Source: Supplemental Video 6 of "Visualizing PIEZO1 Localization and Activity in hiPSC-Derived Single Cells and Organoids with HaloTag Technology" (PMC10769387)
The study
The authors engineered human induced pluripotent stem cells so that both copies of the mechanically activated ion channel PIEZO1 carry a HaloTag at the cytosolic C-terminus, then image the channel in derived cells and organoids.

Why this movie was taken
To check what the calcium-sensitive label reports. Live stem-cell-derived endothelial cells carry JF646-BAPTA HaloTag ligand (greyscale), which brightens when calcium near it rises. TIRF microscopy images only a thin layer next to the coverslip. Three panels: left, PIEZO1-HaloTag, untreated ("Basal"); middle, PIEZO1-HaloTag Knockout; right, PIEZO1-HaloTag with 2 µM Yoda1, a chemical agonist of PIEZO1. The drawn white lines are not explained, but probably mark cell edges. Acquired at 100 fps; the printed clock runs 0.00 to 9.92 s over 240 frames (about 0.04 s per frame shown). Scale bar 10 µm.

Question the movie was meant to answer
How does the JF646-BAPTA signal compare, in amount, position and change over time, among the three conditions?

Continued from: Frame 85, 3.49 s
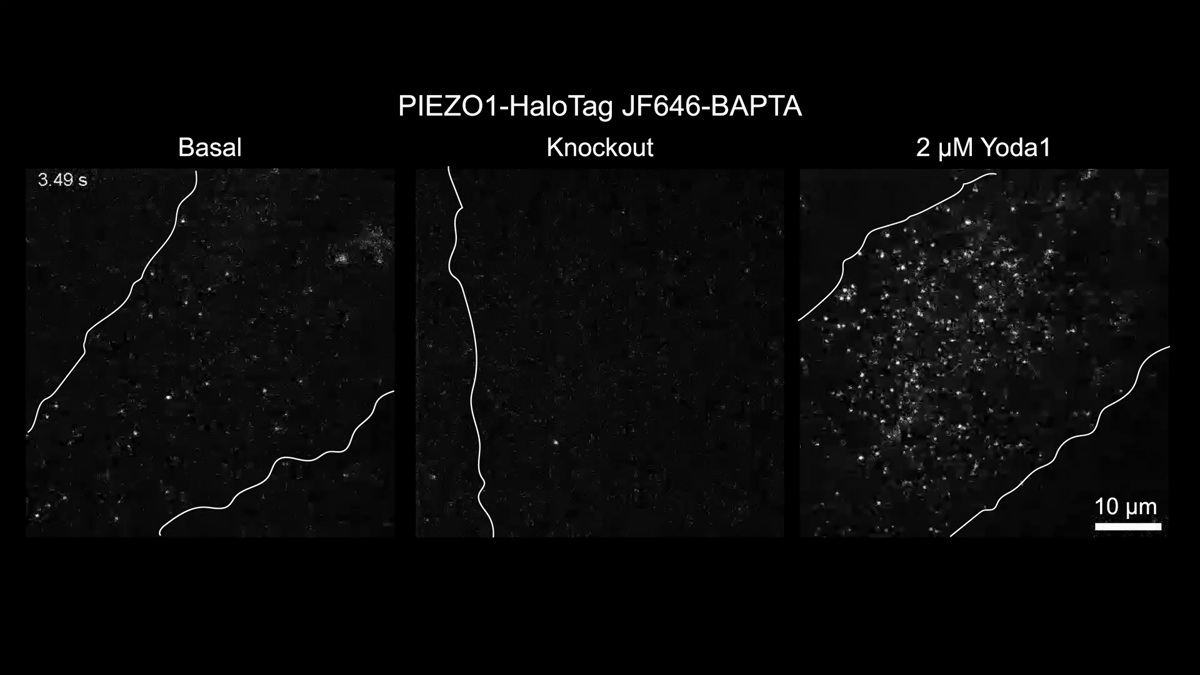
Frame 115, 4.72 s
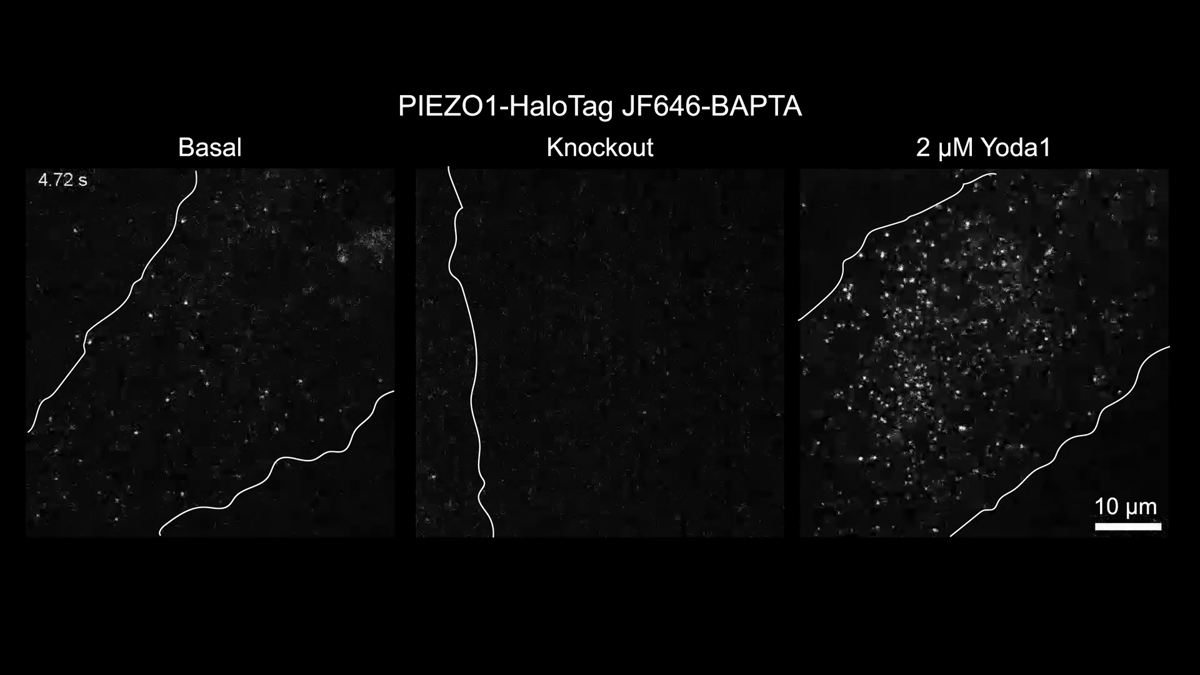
PIEZO1 activity in the Yoda1-treated cell holds its dense central population for another 1.2 s, as individual sites strengthen and fade out of step. The compact group at the upper margin stays in place, and so does a bright site below the central cluster. Such staying power fits long or frequently repeated openings, or small groups of channels, but a steadily bright dye remains possible.

The untreated cell shows a reversible change: the interior site that weakened by 3.49 s stays near background until about 3.85 s, then is bright again through 4.72 s. Bleaching therefore did not cause that dimming. Reopening of the channel would fit, but JF646-BAPTA can also turn fully dark for hundreds of milliseconds even in saturating calcium (PMC13192893), and a closed channel would probably keep some brightness, so dye blinking is at least as likely. Two more sites appear toward the opposite margin from about 4.0 s. The compact site beside the haze brightens slightly near 3.9 s and settles back, never going dark.

In the knockout, the conspicuous speck at 3.49 s proves a flash lasting one displayed frame. A fainter one recurs across the drawn line, perhaps dye stuck to the glass if that line is the cell's edge.

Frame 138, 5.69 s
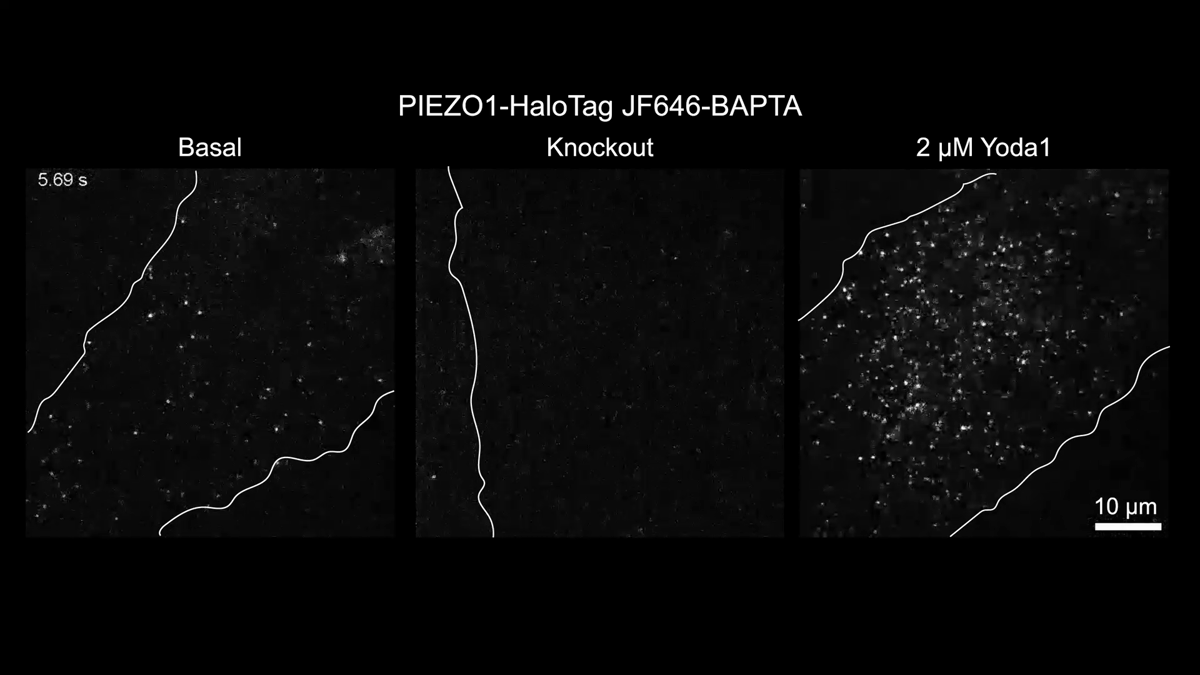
The untreated cell again shows a reversible signal: a site toward its lower margin flickers between bright and near background from about 5.05 to 5.35 s, then is steadily bright once more. This recovery excludes bleaching as the cause. Channels closing and reopening at one place would fit, as would reversible dye blinking, and the drop nearly to background favours blinking, because a closed channel's dyes should still respond to resting calcium. If it is gating, PIEZO1 is revisiting its open state without agonist, perhaps driven by the cell's own contractile tension, though no force is measured here. The compact site beside the haze stays bright throughout, with only small fluctuations.

PIEZO1 activity in the Yoda1-treated cell changes little for another second, with about 280 bright puncta per frame. Its upper central haze looks fuller at 5.35 s and weaker at 5.69 s, but this is no larger than earlier fluctuations.

In the knockout, a bright interior speck present at 5.05 s is absent at 4.89 and 5.22 s, and the faint one across the drawn line recurs. Reversibility alone therefore still cannot identify channel gating.

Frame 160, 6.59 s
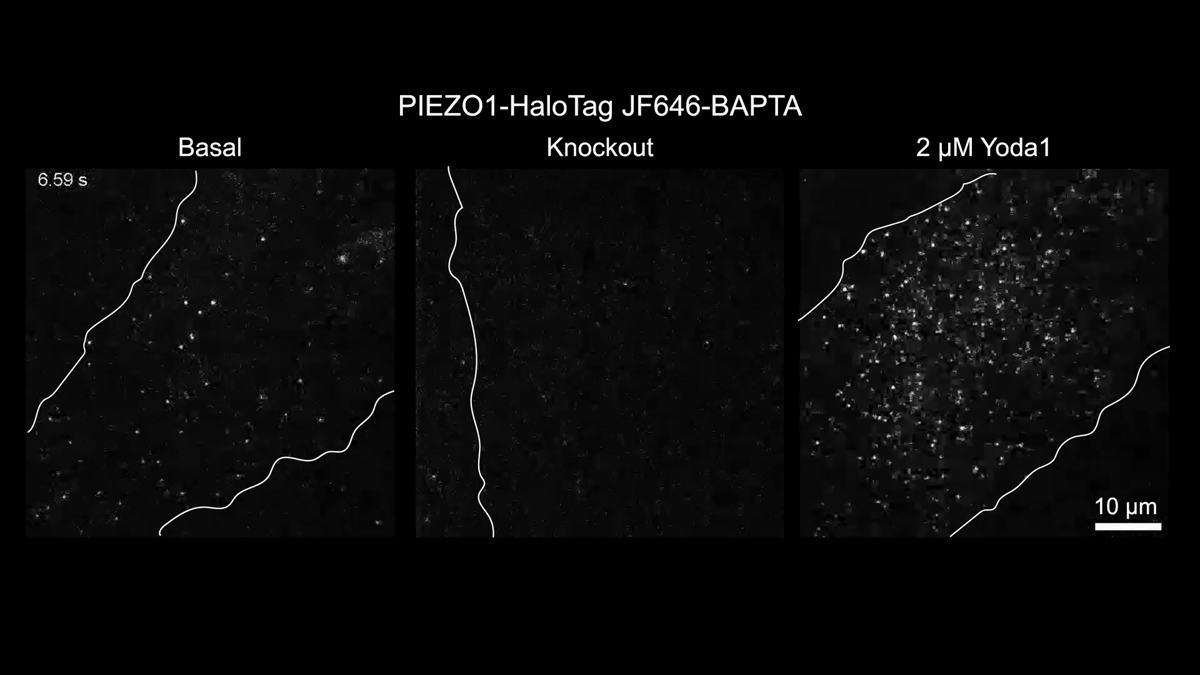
In the untreated cell, single sites change in steps. A site near the upper margin, bright from the start, falls at about 5.95 s to about a third of its brightness and stays there, while a new site farther inside switches on near 6.47 s and soon ranks among the brightest. Loss of one or two of a trimer's dyes, or closure of one channel in a group, would fit the partial drop; the sudden appearance fits opening, recovery from a dye dark state or arrival of a channel.

Position is becoming informative. Some untreated sites have stayed within roughly 0.1 micrometre since the recording began, as tightly as stationary specks in the knockout, while others have wandered over about a micrometre. PIEZO1 has mobile and immobile populations in other cells (PMC12820997), so tethered and free channels could coexist here, although dye stuck in place would also look still.

PIEZO1 activity in the Yoda1-treated cell shows no wave, and its softer look at 6.59 s is probably compression. The group inside its upper margin keeps its place but has fewer bright members than at 3.49 s. In the knockout, one interior speck persists from about 5.95 to 6.5 s among briefer ones.

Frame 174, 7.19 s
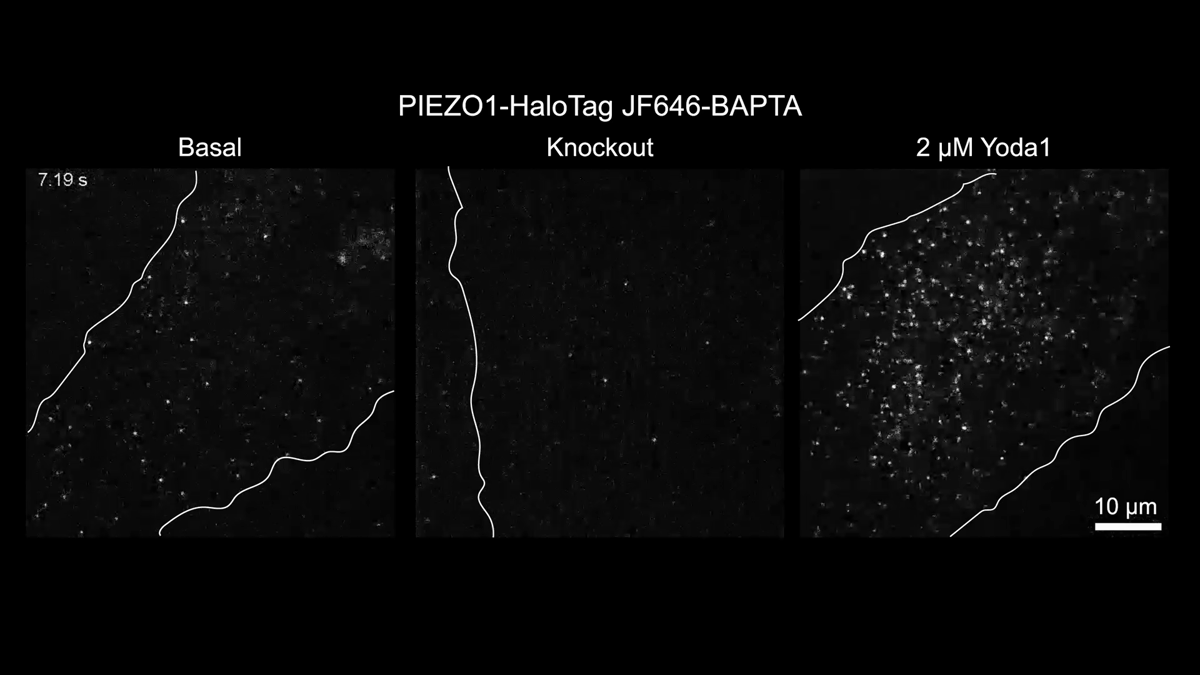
In the untreated cell, several neighbouring sites go quiet one after another. In a loose interior group toward the upper margin, the site that switched on near 6.47 s goes out at about 6.9 s, having shone for some 0.4 s; a second fades near 6.85 s, a third is lost near 7.15 s, and a fourth dims for about 0.1 s and returns. One member stays bright throughout. The members do not vanish together, so independent channel closures would fit better than one shared loss of membrane tension, with bleaching or blinking still possible. Elsewhere in this cell sites persist or appear, including one nearer the top, so the cell as a whole is no sparser.

PIEZO1 activity in the Yoda1-treated cell keeps its dense central population, turning over without a wave. The bright site below the central cluster holds its place throughout, as it did earlier, which fits long-open channels, a small cluster or a steady dye.

In the knockout, specks become briefly more frequent around 6.9 s, and one interior speck persists to 7.19 s. The gap to the untreated cell narrows because channel-independent background rises, so comparing them needs counts over time rather than one frame.

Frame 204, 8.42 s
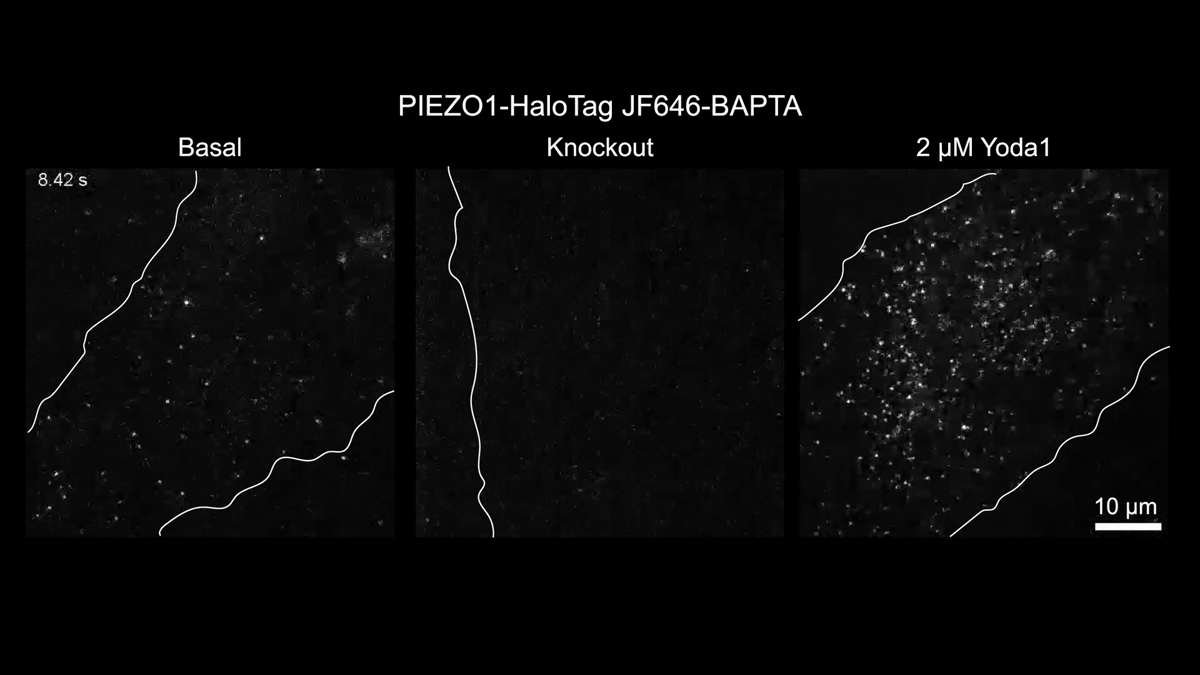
PIEZO1 signals at rest change in discrete local steps in the untreated cell. The interior site that stayed bright through earlier changes gains about a third in brightness between about 7.2 and 7.4 s and is the brightest in the cell by 8.22 and 8.42 s. Another channel opening beside it, or one more dye becoming bright, would fit. A site just inside the upper margin, bright since the recording began, disappears within one displayed frame at about 7.8 s and does not return by 8.42 s, as expected for bleaching, a long closure or a long dye dark state.

Another untreated site, nearer the top, ends about half a micrometre from where it began. A mobile channel could drift that far in about a second, so not every channel is anchored. A neighbouring channel opening as the first closed would look similar.

PIEZO1 activity in the Yoda1-treated cell remains dense but slowly thinning, with about 260 bright puncta per frame. Its upper-margin group and the bright site below the central cluster persist.

The knockout's specks from 7.19 s mostly disappear by 7.39 s; a few appear at 7.82 s, and it ends nearly dark. The narrowing with the untreated cell was therefore transient.

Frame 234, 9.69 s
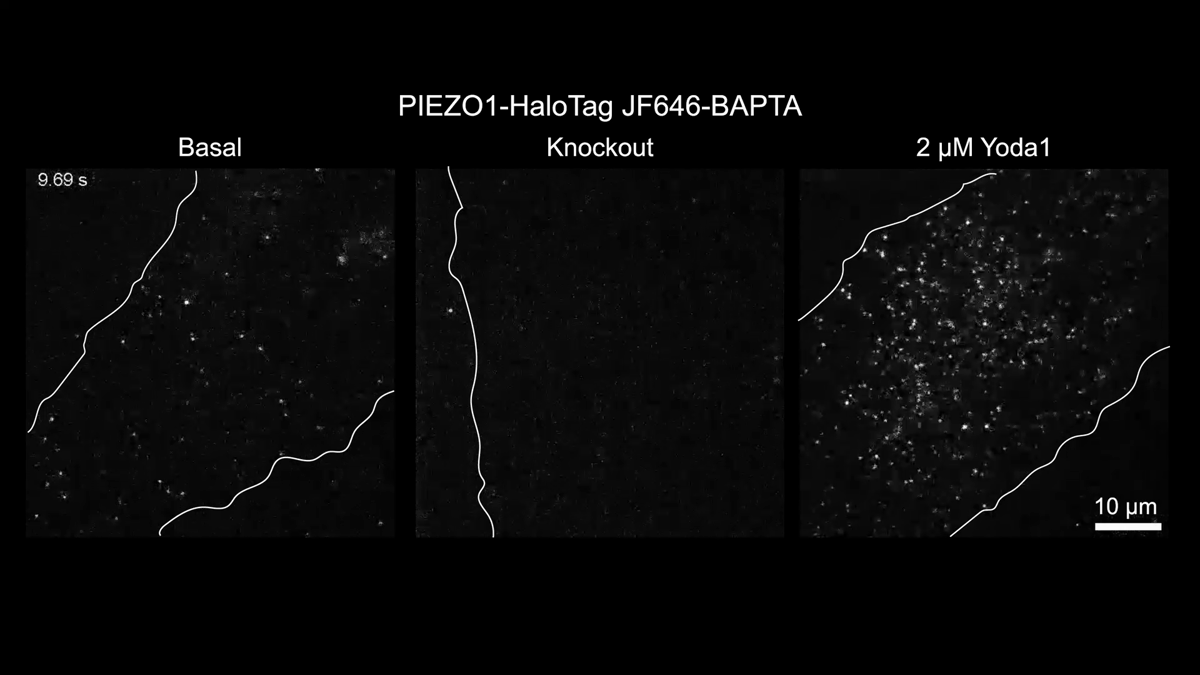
PIEZO1 at rest seems to include both mobile and stationary sites. The untreated-cell site nearer the top ends almost a micrometre from where it was at 8.42 s, but not by steady drift: it stays within a few tenths of a micrometre, shifts about 0.7 micrometre between about 8.95 and 9.15 s, then stays local again. At the diffusion rate measured for PIEZO1 in neural cells (PMC6685976), a channel would typically cover only about a quarter of a micrometre in 0.2 s, so an unusually fast hop or one channel fading as a close neighbour brightened could both explain it. The bright interior site stays in place, making whole-cell movement unlikely. Another untreated site, visible from the start, is lost abruptly at about 9.05 s and does not return, as expected for bleaching, closure or a long dark state.

PIEZO1 activity in the Yoda1-treated cell stays dense and turns over, and the bright site below the central cluster holds its place. Its brightest puncta are fewer than at the start.

The knockout shows only isolated specks, most of them short-lived, one across the drawn line. The ranking therefore holds: Yoda1 far above untreated, untreated above knockout.

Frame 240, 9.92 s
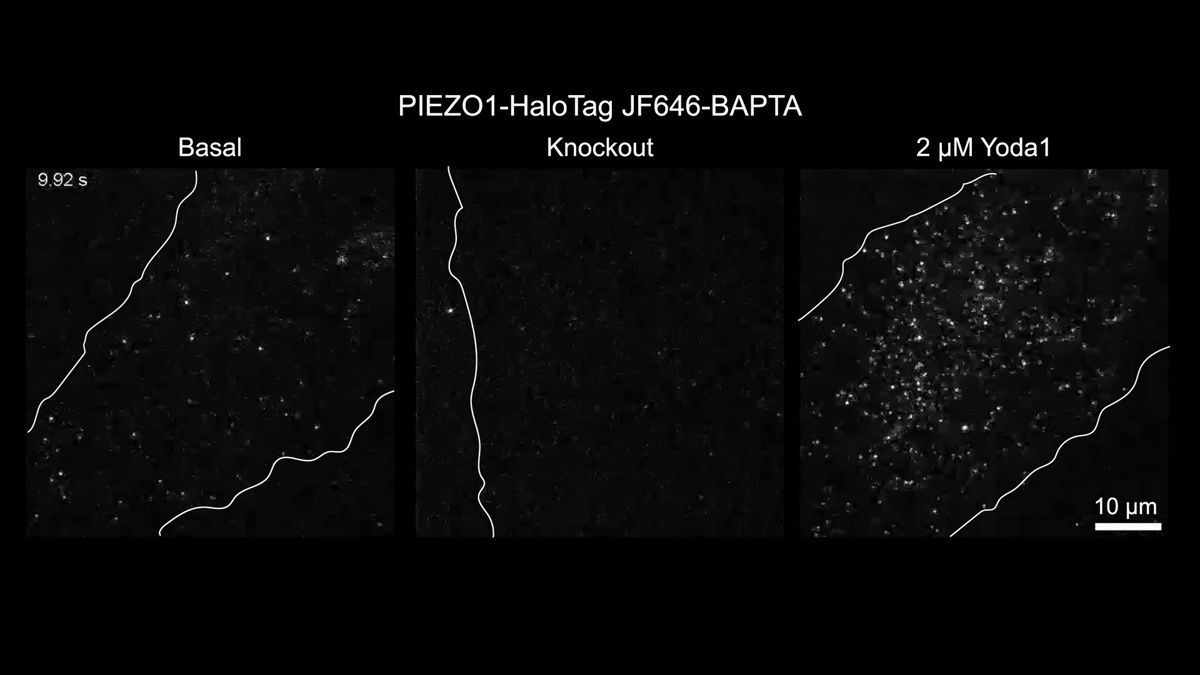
PIEZO1 activity in the Yoda1-treated cell ends with the layout it began with, a dense central population whose sites turn over individually, but somewhat thinned: about a fifth fewer bright puncta than at 0.2 s. Signal above cell-free background has fallen by about a quarter in both the treated and untreated cells, and knockout specks have thinned too. A decline shared by all conditions points to bleaching, perhaps helped by compression, more than to loss of the agonist's effect. In the untreated cell, the bright interior site dims but remains, as does the one beside the haze; bleaching or fewer open channels could explain either. The knockout's main signal is a stationary speck across the drawn line, flickering without PIEZO1-HaloTag.

Across the recording, agonist multiplies the number of bright sites about fivefold, yet single puncta have much the same range of brightness in both cells, as expected if Yoda1 raises open probability. I should refine my opening note: the knockout removes the tag along with the channel, so it shows that the label is specific but not that brightness follows calcium. The Yoda1 contrast supports that link, but no knockout with Yoda1 is shown, and comparing single cells leaves differences in channel number or labelling open.

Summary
PIEZO1 opens under membrane tension and admits calcium. JF646-BAPTA on its HaloTag should brighten near that influx, although a general calcium rise could brighten it too. The Yoda1-treated cell had hundreds of puncta from 0.00 s, densest beneath its middle, so its response was already established. Individual sites strengthened and faded out of step through 9.92 s, with no wave or shared shutdown, while bright puncta slowly thinned by about a fifth. The untreated cell lost a similar share of its signal and knockout specks thinned too, so bleaching is a likelier main cause than desensitisation. The untreated cell kept sparse sites that changed in steps: one switched on by about 1.1 s, one fell to a third near 5.95 s, and one vanished near 7.8 s. The knockout stayed nearly dark apart from specks, some bright, lasting or recurrent. JF646-BAPTA itself blinks to a dark state (PMC13192893), so one site's brightness or flicker cannot prove gating.

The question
Bright puncta average roughly 12 per 100 square micrometres with Yoda1, 2.4 in the untreated cell and 0.3 in the knockout, the last about as sparse as cell-free areas in the other panels. Treated-cell puncta concentrate centrally; untreated sites are scattered, with a separate haze; knockout specks show no evident pattern. Single puncta have a similar brightness range with and without Yoda1, so the agonist mainly changes their number. Sites fluctuate in all three, but the ranking never reverses, though the lower gap narrows briefly near 6.9 s as knockout specks increase. The movie answers amount and position clearly for these cells, but change over time only partly. Because the knockout also lacks the tag, it tests label specificity, not calcium dependence. Single cells, no pre-Yoda1 period and no Yoda1-treated knockout limit the causal conclusion.

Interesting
1. The Yoda1-treated cell's signal is densest centrally and sparse near its margins. Channels may be concentrated or more active there, or that membrane may lie closer to the coverslip. The pattern is clear, its cause uncertain. A calcium-insensitive HaloTag dye plus a membrane marker, before and after Yoda1, would separate these.

2. Some untreated-cell sites stay within about 0.1 micrometre for nearly 10 s while others wander over a micrometre, and one shifts about 0.7 micrometre in some 0.2 s near 9.0 s. Mobile and tethered PIEZO1 may coexist, as reported in other cells (PMC12820997); confidence is moderate, because still sites could be stuck dye and the fast shift could join two channels. Tracking many channels with a steady dye, with and without actin disruption, would test this.

3. Some untreated-cell sites go nearly dark and return at the same place, one between about 3.4 and 3.85 s. PIEZO1 may reopen without agonist, perhaps under contractile tension, but a closed channel's dyes should keep some brightness, so blinking is at least as likely. Calcium removal, contractility inhibition and a tagged, non-conducting PIEZO1 would help separate the two.

